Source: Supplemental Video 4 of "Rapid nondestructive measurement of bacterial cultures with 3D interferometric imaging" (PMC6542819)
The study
The authors test white-light interferometry (WLI), a label-free optical method that maps surface height, for following bacteria on agar plates over time. They use Bacillus thuringiensis and Pseudomonas fluorescens.

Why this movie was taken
It is the wide-field series for B. thuringiensis. A 2 µl drop of diluted liquid culture (10^-3 in the matching figure) was placed on agar so that the whole spot could be imaged in one field of view (about 4.6 x 3.4 mm; 2.5x objective, 0.55x field lens). It is a single panel seen from above. There is no stain: false colour is height, from black/yellow (0 µm) through green, blue and purple to red/pink (15 µm). In WLI images, pixels with no height reading may also be black. Slow background waviness was filtered out. The printed clock runs from 1 h to 11 h after plating. Scale bar 1 mm. The file has 674 frames but only about 35 distinct ones, so images are held.

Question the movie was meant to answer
How does the surface of the culture spot change over time, and can individual colonies be told apart, when, and with what shape and height?

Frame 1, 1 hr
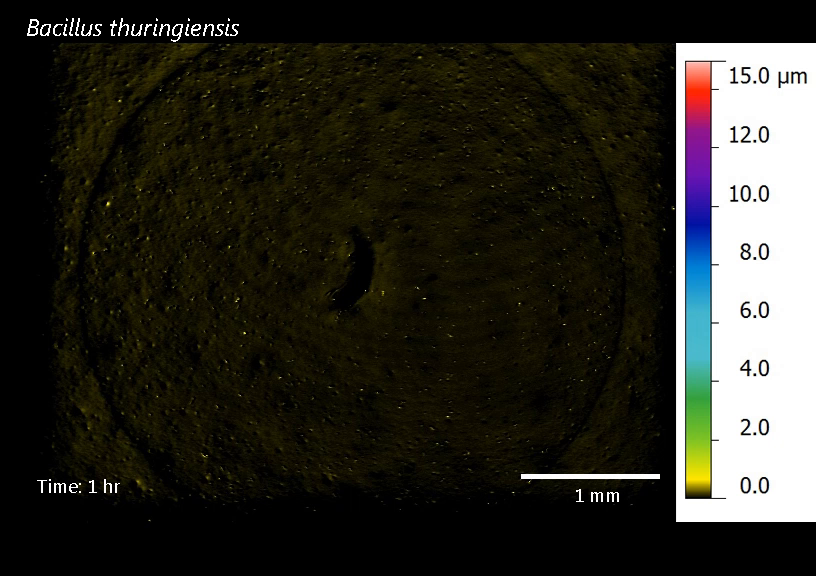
*Bacillus thuringiensis* is a rod-shaped, spore-forming soil bacterium whose cells are about 1 µm wide and a few micrometres long. On agar, each viable founder takes up nutrients diffusing from below, elongates and divides. In this species the daughters often stay joined in chains, so a founder's descendants generally spread as a thin sheet and then stack into layers as crowding makes sideways expansion harder. Height therefore reports accumulated biomass. Diluting the culture should space the founders far enough apart for the experiment to show when each becomes a separate colony, how it grows, and whether neighbours merge.

At 1 h the founders have built no detectable colonies: the surface inside the spot stays near 0 µm and has much the same texture as the agar outside. The cells are probably still adjusting to the plate or in their first divisions. Some of the sharp, tiny specks inside the spot may well be founders, singly or as short chains and clumps, but they cannot be counted yet, because similar specks lie beyond the inoculated area and single rods are near or below what this wide field resolves. The faint ring, nearly 4 mm across, most likely marks where the drop's edge sat before its liquid soaked in or dried. The central crescent is probably a pipette-tip dent, or agar giving no height reading, rather than growth.

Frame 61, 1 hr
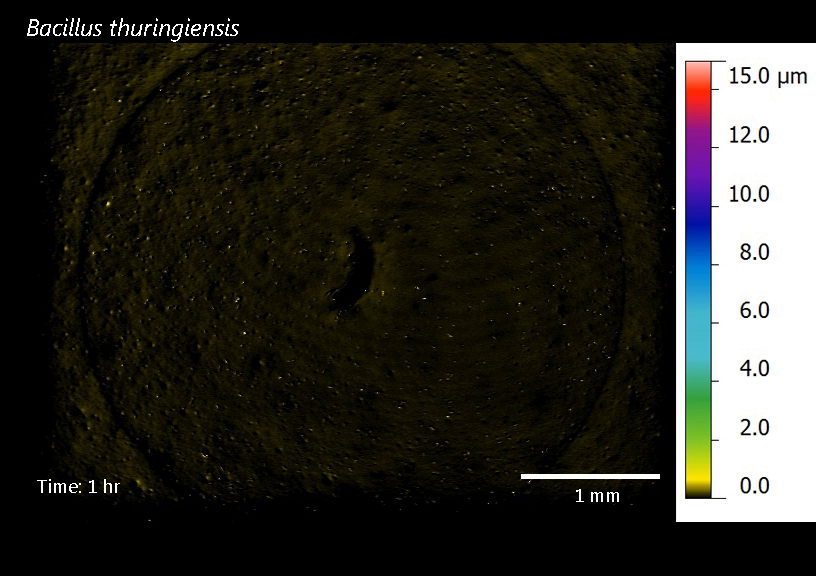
The founders cannot be said to have done anything new here: the clock still reads 1 h and the surface is the same height map held on screen, so no time has passed for the cells. The lack of change therefore says nothing about lag, and it does not mean the cells are inactive.

Rods at this stage probably are taking up nutrients and making ribosomes and enzymes for growth on the plate, and they can elongate or even divide once or twice while lying flat. That would lengthen a chain by a few micrometres without adding height, which is too little to see at this scale. The specks keeping their place and size is likewise no test of what they are, since a repeated image would show that for cells, debris and agar bumps alike.

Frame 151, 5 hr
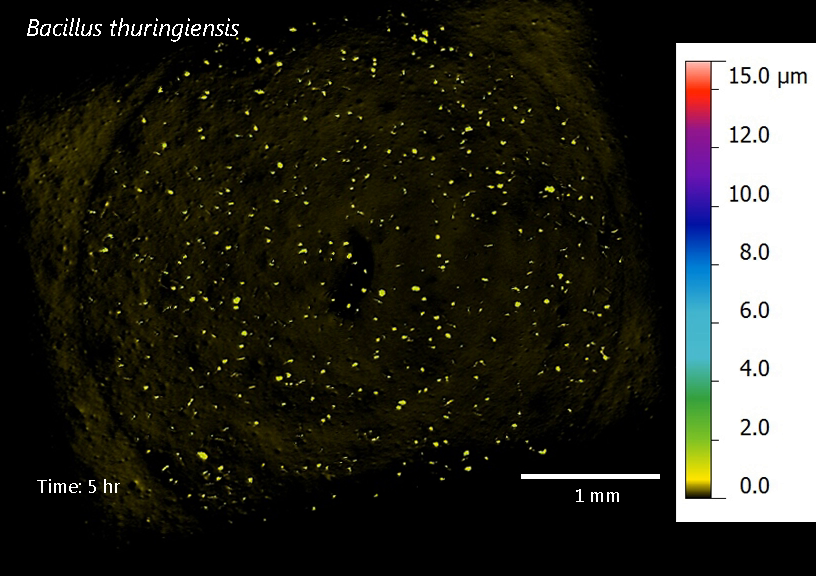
The founders have come through their slow start and are building separate microcolonies. By 4 h, short dashes dot the area inside the drop ring, and by 5 h many have thickened into compact patches, typically about 25-35 µm across and up to about 60 µm. Most lie exactly over specks already present at 1 h, far more often than chance would allow, so many of those specks were probably founders that stayed where the drop left them. Other specks, including most of the fainter ones outside the spot, grew nothing and are probably agar texture, debris or cells that did not grow. Visible enlargement began between 1 and 4 h, but the gap hides exactly when.

The dashes are probably chains of daughters still joined end to end. In chaining *B. subtilis*, one cell grows into a chain that buckles locally and crumples (PMC6533293); similar folding could turn a line into a patch here. The patches stand only about 1-1.5 µm high, so most biomass is spreading across the agar, probably one cell deep.

Neighbours differ: some are broad while others remain thin dashes. Unequal lag, or founders deposited as clumps, could explain this. Patches also appear inside the central crescent, favouring a shallow dent that cells can colonize.

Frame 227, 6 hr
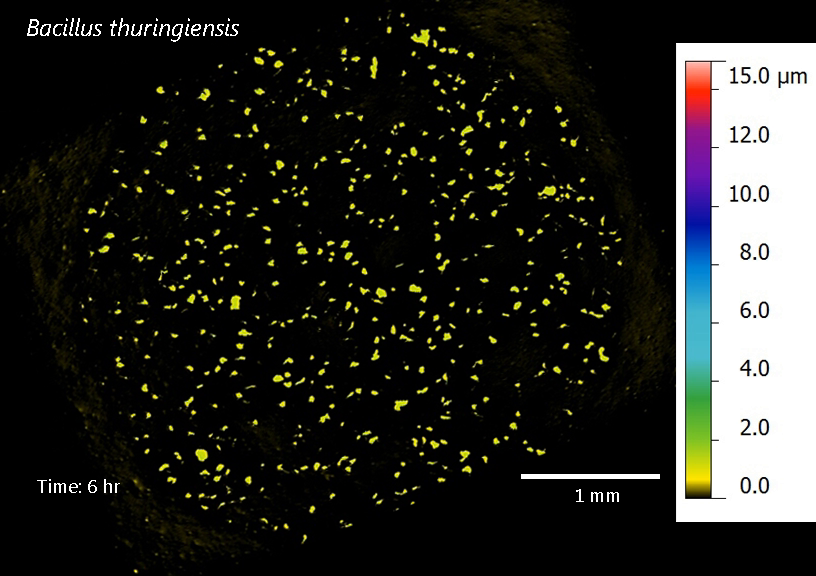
The microcolonies are growing mainly by spreading. Between 5 and 6 h many patches widen from about 25-50 µm to 40-80 µm, while their surface stays at roughly 1-2 µm, so new cells are still finding room on the agar instead of stacking. In so thin a sheet nearly every cell probably touches the food supply, so rods throughout the patch can elongate and push their neighbours outward. The area gain suggests about one or two biomass doublings, though the agar background also reads lower now, making this approximate.

Patches keep their positions, so growth, not swarming, is expanding them. Their angular, lobed outlines fit folded chains. Thin dashes have become fewer as many thickened in place, so slower starters are following the same route.

The closest neighbours are already joining: a pair left of the centre now forms one oblong patch, and a cluster at the spot's upper edge forms an irregular one. A patch therefore need not descend from one founder.

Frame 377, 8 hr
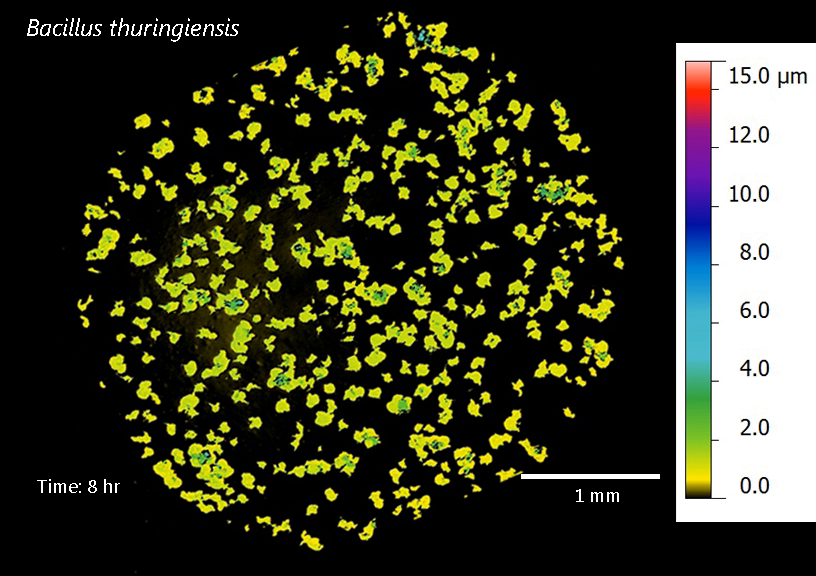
The larger microcolonies have begun growing upward as well as outward. Through 7 h nearly all remain thin sheets about 1 µm high, though wider; only the cluster at the spot's upper edge shows its first few raised points then. By 8 h many patches span about 80-150 µm, and the interiors of the largest reach roughly 2-4 µm, while the rims stay near 1 µm. Since a flat sheet reads a little over 1 µm, that is probably two or three layers of rods, though speckled, uneven interiors make exact peaks uncertain. Less than a tenth of the covered area has risen this way.

Inner cells are hemmed in by neighbours, so their elongation probably builds pressure until chains buckle or rods tip off the agar; edge cells can still push onto bare surface. *E. coli* colonies on agar make a similar switch, keeping a single-layer rim around a layered core (PMC3498271), and modelling attributes it to pressure from friction with the agar (PMC6411370).

Patches that were largest at 6 h are among the first to thicken, which fits a crowding threshold more than a common clock time. Three neighbours just below and left of the centre fused by 7 h and had piled up by 8 h. Such fusions are now common, so colonies are becoming harder to count. Spiky margins suggest protruding chain loops, although some are already smoother than at 7 h.

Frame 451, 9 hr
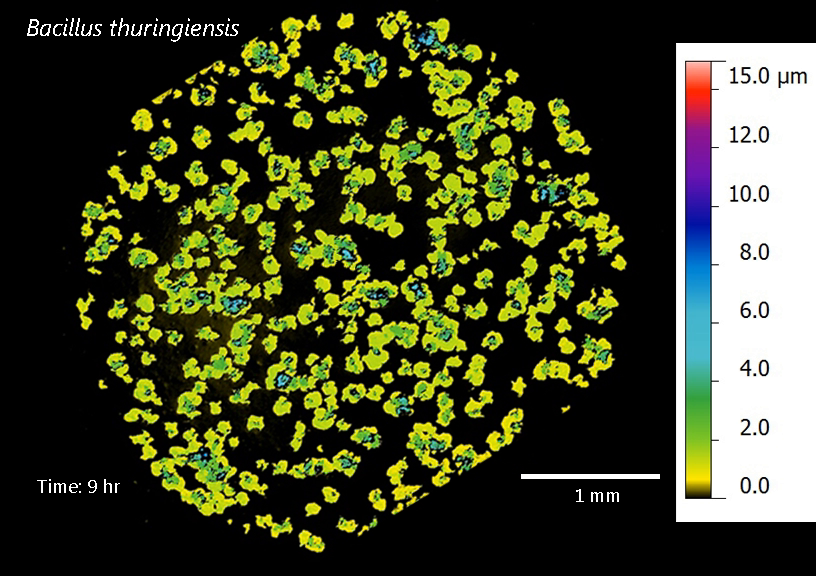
Layering has spread from a few early colonies to many across the spot. Medium-sized patches that were flat at 8 h now have interiors of 2-4 µm, and the first to thicken reach about 4-6 µm, perhaps four or five layers of rods. One compact colony below and right of centre rises from roughly 2.5-3 to 4-5 µm while widening from about 155 to 180 µm, less of an area gain than most patches make this hour, so much of its new biomass is going upward. Rims stay near 1 µm and the smallest patches mostly remain sheets, supporting the crowding threshold. Black flecks inside the tall interiors are probably lost height readings on rough, steep surfaces, not holes.

Some margins are rounder, probably because growing chains fill the gaps between protruding loops. Neighbours also keep meeting: several patches just right of and below centre have become one arc-shaped mass, already 2-3 µm high in places. At only a few micrometres deep, upper cells can probably still get nutrients diffusing from the agar.

Colonies cut off along straight lines at the spot's edge reflect image cropping, not a growth barrier.

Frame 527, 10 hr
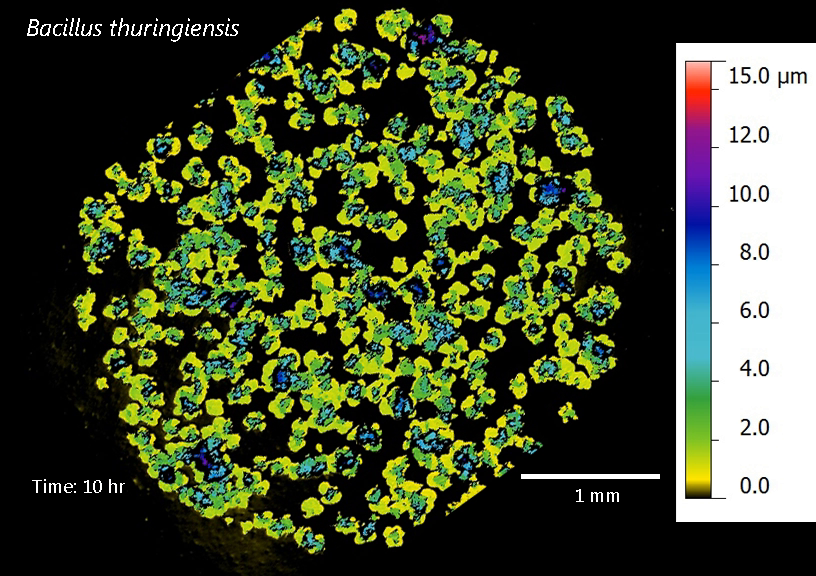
The colonies are now thickening across most of the spot while still spreading, but they claim bare agar more slowly for their size: new ground adds a little over a third to the covered area this hour, against about half the hour before. Many interiors that stood at 2-4 µm now read about 4-6 µm, and the earliest to thicken reach about 8-12 µm, probably many layers of rods. Lost readings have multiplied in these interiors, so true peaks are uncertain. Rims remain near 1 µm as they advance, which fits edge cells continuing to push onto bare agar while hemmed-in cells behind them add layers.

A round colony below centre rises strongly while widening only modestly, whereas some small patches remain flat, again favouring crowding over a shared clock.

Spreading has also closed many gaps: a row of patches near the lower edge is now almost one band, and central clusters form branching masses around bare agar, with roughly 60% of the spot covered. Contact itself probably explains much of the slower spreading, because joined neighbours lose free edge. Each mass probably contains several founders' lineages, so colonies were easier to tell apart at 5-7 h. Neighbours probably increasingly share nutrients, but nothing here separates an early nutrient effect from lost edge.

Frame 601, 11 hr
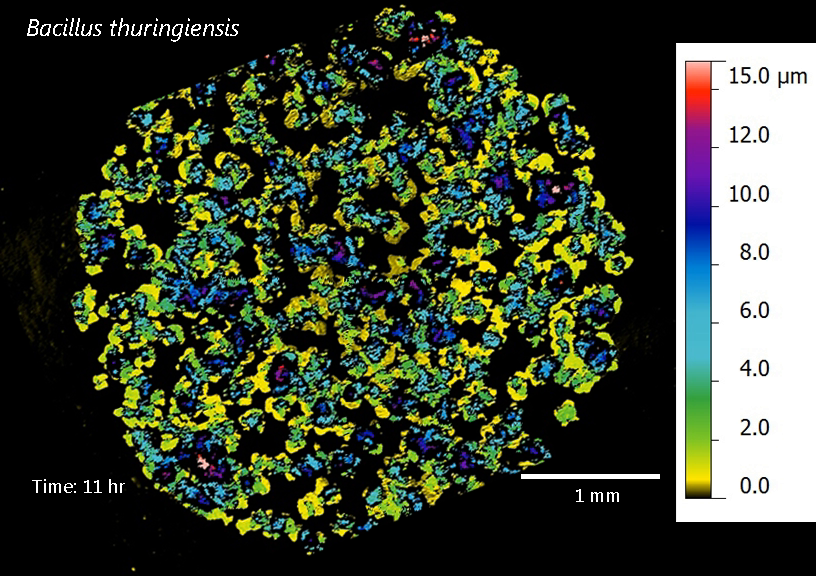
The colonies are building strongly into height, and still spreading, though new ground adds only about a fifth to the covered area. Many interiors rise from about 4-6 µm to 5-8 µm, and the tallest colonies go from roughly 8-12 µm to 12-15 µm, where the scale ends. A gain near 4 µm in an hour is more than a single bottom layer could supply at the pace seen up to 7 h, but a growing zone some 4-5 µm deep would be enough. In *E. coli* colonies, nutrient penetration limits such a zone to the base, whose cells lift those above (PMC6411370), so continued rise does not show that cells near the top are still dividing. Loosely folded chains could also add height without equal biomass.

One isolated patch at the spot's lower right margin, of ordinary size at 6-7 h, has widened from about 125 to 165 µm and filled its notches. Its surface now reads about 2-2.5 µm across most of its width, so a second layer has probably spread over it, while crowded colonies stand much taller.

Many flat patches and rims across the spot read closer to 0 µm although some have widened, probably a shifted height baseline rather than lost cells. Dropouts now break up most masses, so individual colonies are hard to separate, and this last view cannot show whether total growth is slowing. Colonies newly visible along the straight-cut edge reflect changed cropping.

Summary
*Bacillus thuringiensis* founders turn nutrients from the agar into new rods. These spread while there is room and pile up where neighbours hem them in. At 1 h the founders had added no measurable height, though many later patches lie exactly over specks already present then, so many founders were probably in view and stayed put. By 4-5 h they had built short dashes, probably cell chains, and thin patches mostly 25-35 µm across and 1-1.5 µm high. Through 7 h the patches grew almost entirely sideways, with covered area rising about 2.5-fold per hour and heights near one sheet of cells. At 8 h the larger ones began to layer, with interiors of 2-4 µm behind rims near 1 µm. Layering was widespread by 9 h, and the leaders reached 4-6 µm, then about 8-12 µm at 10 h. At 11 h many interiors stood at 5-8 µm and a few peaks at 12-15 µm, where the scale ends. Spreading continued meanwhile, fusing neighbours into branching masses, but it slowed in proportion: new ground added about half the covered area from 8 to 9 h and about a fifth from 10 to 11 h. Lost free edge probably explains much of this. Height was still rising at the end, but dropouts and a baseline shift leave open whether nutrients had begun to limit growth.

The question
The movie answers the question partly. The surface changes from near-flat (1 h) to scattered thin patches (5 h), patches with raised centres (8-9 h) and a crowded, uneven layer up to about 15 µm high (11 h). Individual colonies can be told apart best at 5-7 h, when roughly 400-500 separate patches are in view, and fusion leaves roughly 280 at 8 h and fewer than 200 at 9 h. They are small, lobed sheets at first, then rounder, with thick interiors and thin rims. By 10-11 h fusion and lost height readings make most hard to separate. Onset of visible enlargement is known only to lie between 1 and 4 h. Late peak heights are uncertain because of dropouts and baseline shifts, and even a separate patch may have several founders.

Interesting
1. The early leaders stay ahead. Three of the most conspicuous clusters at 5 h (upper edge, right side and lower left) are among the highest peaks at 11 h, two of them the tallest. Across all patches, though, early size predicts final height only weakly. Shorter lag or several founders landing together could explain the leaders. The match is clear for these clusters, the cause is not; mixing two fluorescent strains and tracking single founders from plating would separate them.

2. Layering goes with patch size and crowding more than clock time. At 9 h most patches wider than about 180 µm have raised interiors, while few of those narrower than 120 µm do. An isolated patch at the lower right margin, of ordinary size at 6-7 h, was only about 2-2.5 µm high when 165 µm wide at 11 h. Yet in the same study's close-up of a single colony a second level appears when it is only about 50 µm wide, so the critical size is not fixed. Growth pressure is a likely trigger, with moderate confidence. Confocal time-lapse on agars of different stiffness or adhesion should shift the critical size.

3. Margins are spikiest at 7 h and smoother at 8-9 h in patches of similar size. Folded chains could protrude as loops whose gaps later fill. Confidence is low, because single cells are not resolved. High-magnification imaging, and a strain whose daughters separate readily, would test this.

